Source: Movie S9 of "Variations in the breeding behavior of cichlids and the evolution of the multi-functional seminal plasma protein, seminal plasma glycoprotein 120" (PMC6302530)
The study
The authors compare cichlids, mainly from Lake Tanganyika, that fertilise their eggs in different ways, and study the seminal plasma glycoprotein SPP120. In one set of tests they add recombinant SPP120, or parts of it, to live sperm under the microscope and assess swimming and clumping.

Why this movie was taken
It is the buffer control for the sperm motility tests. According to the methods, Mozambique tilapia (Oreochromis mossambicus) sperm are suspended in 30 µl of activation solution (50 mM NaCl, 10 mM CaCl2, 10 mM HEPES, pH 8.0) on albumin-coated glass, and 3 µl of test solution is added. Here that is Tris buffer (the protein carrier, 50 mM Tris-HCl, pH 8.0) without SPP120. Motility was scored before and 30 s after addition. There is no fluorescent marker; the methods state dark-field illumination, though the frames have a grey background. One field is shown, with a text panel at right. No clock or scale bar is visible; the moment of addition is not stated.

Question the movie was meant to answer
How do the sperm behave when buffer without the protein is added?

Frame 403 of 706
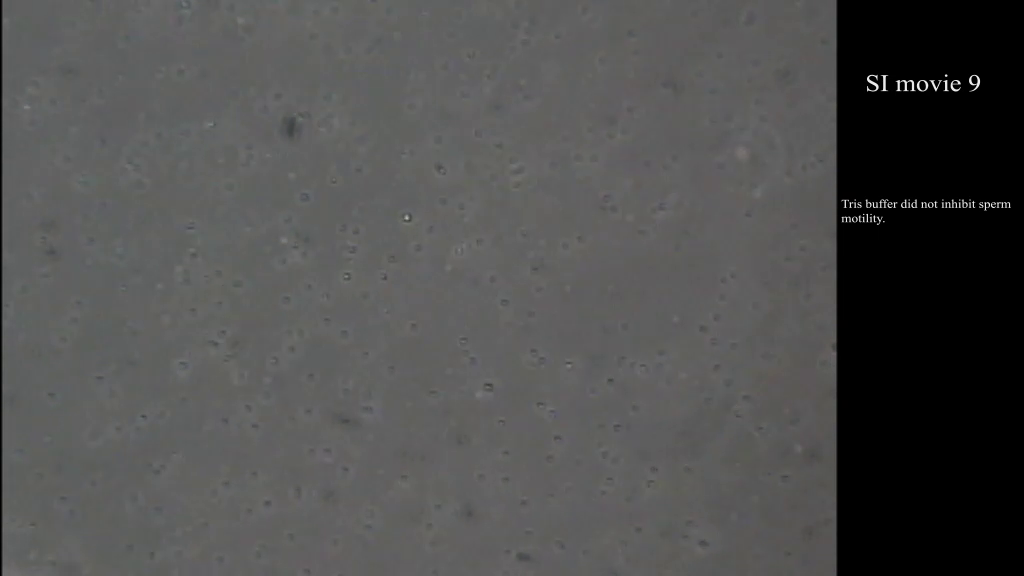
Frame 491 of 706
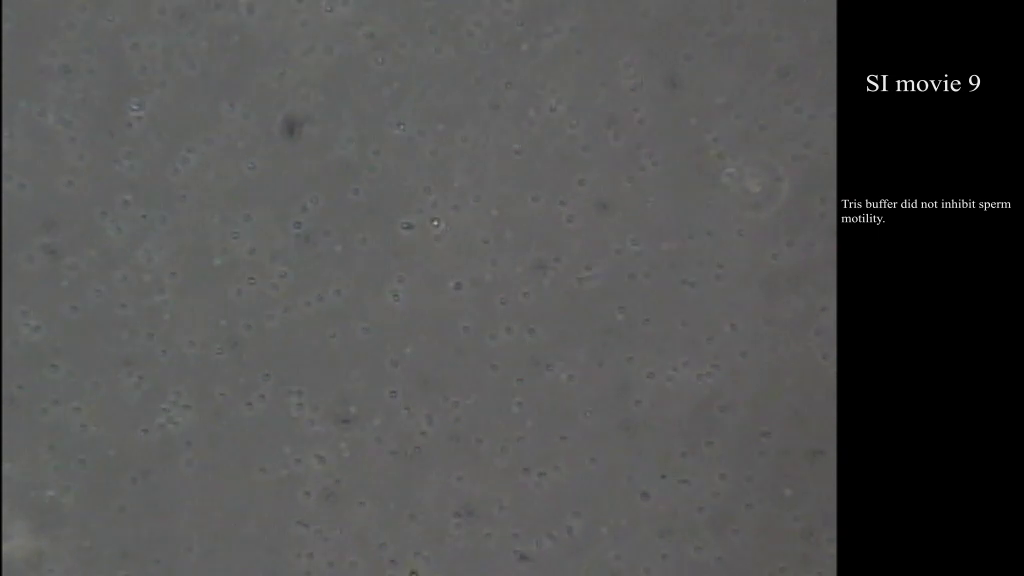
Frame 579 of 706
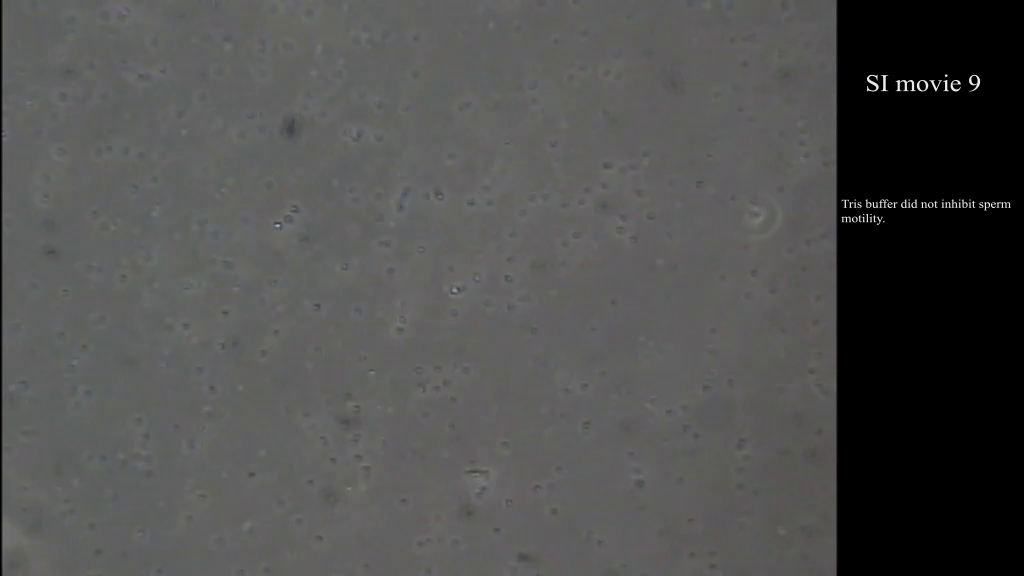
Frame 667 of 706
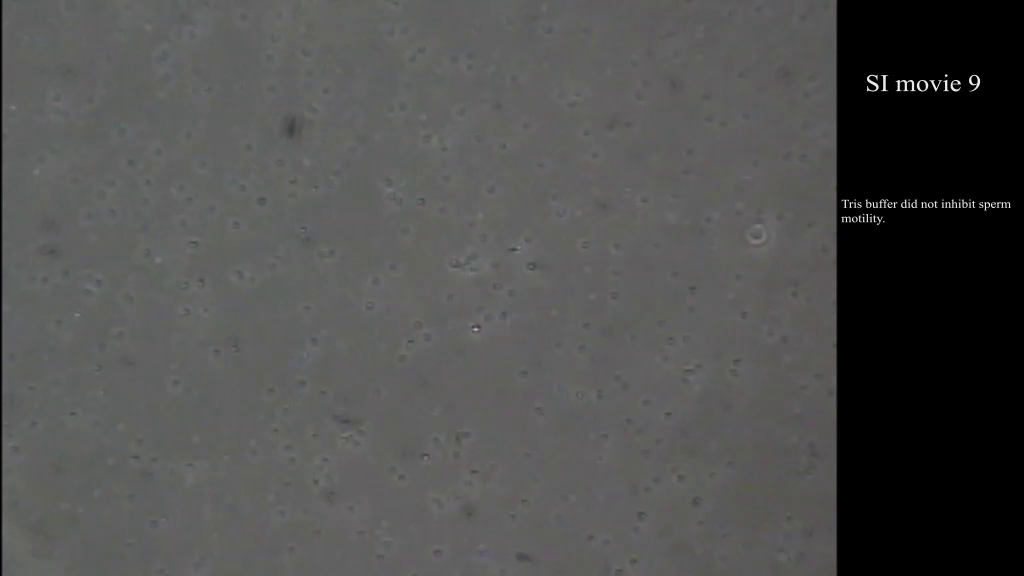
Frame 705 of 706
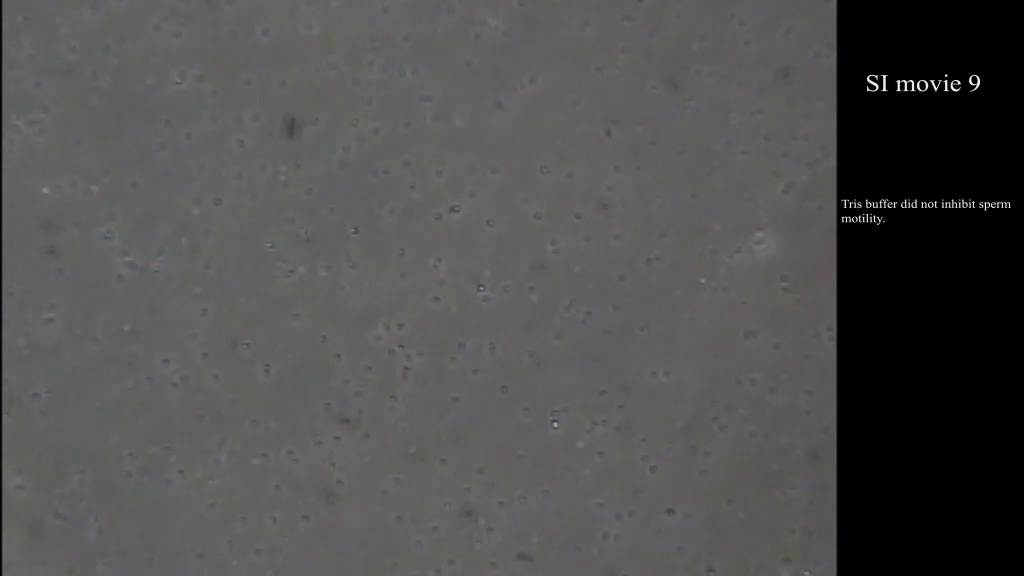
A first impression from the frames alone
A sperm circles six to seven times in one sense, then switches to a nearly straight course. The frames and notes show this cell sweeping in, looping repeatedly between about frames 403 and 639, then leaving on a much straighter path until the end. A steady current cannot do this. Established knowledge: an asymmetric flagellar beat or closeness to a surface bends a sperm's track. Inference: late in the record, well after the probable Tris addition, the beat became more symmetric (for example through a calcium change), or the cell left the surface. The background asks only whether sperm are motile, so a mode switch is not explained by it.

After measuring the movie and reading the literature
One fish sperm circles, reverses, then straightens out
In a buffer-only control, one bright tilapia sperm out of five that could be followed looped partway anticlockwise, then almost seven times clockwise, then swam off slower on a wavering but roughly straight course.

What cannot be tested comes first. The movie does not resolve the flagellum, head side, height or calcium, and the change of course was seen in 1 of 5 bright swimming heads that could be tracked. The cause is therefore open.

The path itself is real but was described slightly wrongly. The brightest head forms one continuous track from frame 355 to 705. It makes about 0.7 of an anticlockwise loop, reverses near frame 395, makes about 6.8 clockwise turns until about 643, and then shows almost no net turning. 'One sense' is wrong for the opening loop, and circling was interrupted by a nearly straight stretch at 515-535. The last change is clear: fifty-frame windows turn 285-590 degrees clockwise while circling and 16-47 degrees the other way afterwards. The turn rate falls over about 20 frames, roughly half a loop. The final course wavers about 6 px sideways and is almost 30% slower.

Simple artefacts fail. No equally bright head comes within 25 px at the switch, a second linker follows the same path through it, and slow objects hardly drift. The disturbance that probably marks buffer addition ends near frame 125.

My preferred reading, at about even odds, is a spontaneous change in how an asymmetric beat steers the cell, for example by rolling. The reversal supports it, since a fixed asymmetry that only fades would not reverse. Mouse sperm behave in this way without stimulus. Against it, the cell slowed, and its image shows no sign of rolling. Leaving the glass is the main rival: by eye the cell arrives out of focus on a straighter path. Its peak, width and dark rim did not change at the switch, but I could not show that this measure would detect a small rise. A calcium or ageing effect fits the slowing, and trout sperm change path with calcium and medium. Contact with a neighbour near 641-647 remains possible.

One other bright head circled, about 1.65 turns anticlockwise, without a switch; three kept nearly straight. In S5 and S7 no tracked head circled, but most sperm there are immobilised. The ordinary dark heads remain uncounted, because the linker used for them missed the known case.

The paper scores only the motile fraction; Figs 7, 8 and S8 show no paths. Circular and linear swimming are both documented in other fish. What is left is a one-cell example, in tilapia, of known behaviour. It does not change the control's conclusion.

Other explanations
1) Left a surface: about 0.25. For: it seems by eye to arrive as a pale defocused spot on a straighter path (frames 331-353); wall circling is established knowledge. Against: unchanged head image, though a few micrometres of height could go unnoticed; the sense reversed while in focus. 2) Calcium or late-motility change in beat symmetry: about 0.15. For: slower at the switch; trout sperm path depends on calcium and medium. Against: no calcium readout, 10 mM calcium throughout by the Methods; the earlier near-straight stretch at 525 was not slower (4.2 px/frame). The field-wide linker shows no shared change but missed the target, so that is not evidence. 3) Brief contact with a neighbour near 641-647: about 0.08; heads come close, contact cannot be shown. 4) Track swap: under 0.03. 5) Flow or drift: under 0.02; slow objects drift a median 0.04, 0.07 px/frame.

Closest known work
Nearest: PMC4354980 (opened, passages): mouse sperm; a single spontaneous roll flips a circular path between clockwise and anticlockwise, and regular rolling gives straight averaged paths. Same: unstimulated reversals and mode changes. Differs: mouse, with flagellum and head side resolved. What is left as new is only the species and that all three modes occur in one track. PMC8430650 (opened, passages): rainbow trout circles, straight runs and turn-and-run depend on calcium, osmolarity and ovarian fluid; differs by imposed media. PMC13440221 (opened, passages): Piaractus mesopotamicus paths go from circular to linear after activation, as a population. PMC7017342 (opened, passages): asymmetric beat turns, symmetric beat goes straight. PMC8249298 and PMC11809349: abstracts only; planar asymmetric beat gives circles, rotation makes paths straight.

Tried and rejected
The first field-wide linker favours straight tracks and recovered no piece of the target (failed positive control), so how common circling is among ordinary sperm is unknown. The sparse bright-head linker recovered the target in four pieces, one only 82% on its path (325-459, which strays at the end), and covers only bright heads. One script crashed, redone in a check. Head image as a height proxy found no difference, but I had no known height change to show that it would detect one. Frame rate unknown: captions of S5 and S7 put addition at 2 s and the light disturbance begins near frames 25-44, so about 15 frames/s is a guess; rates are per frame. No scale bar, so no micrometres.

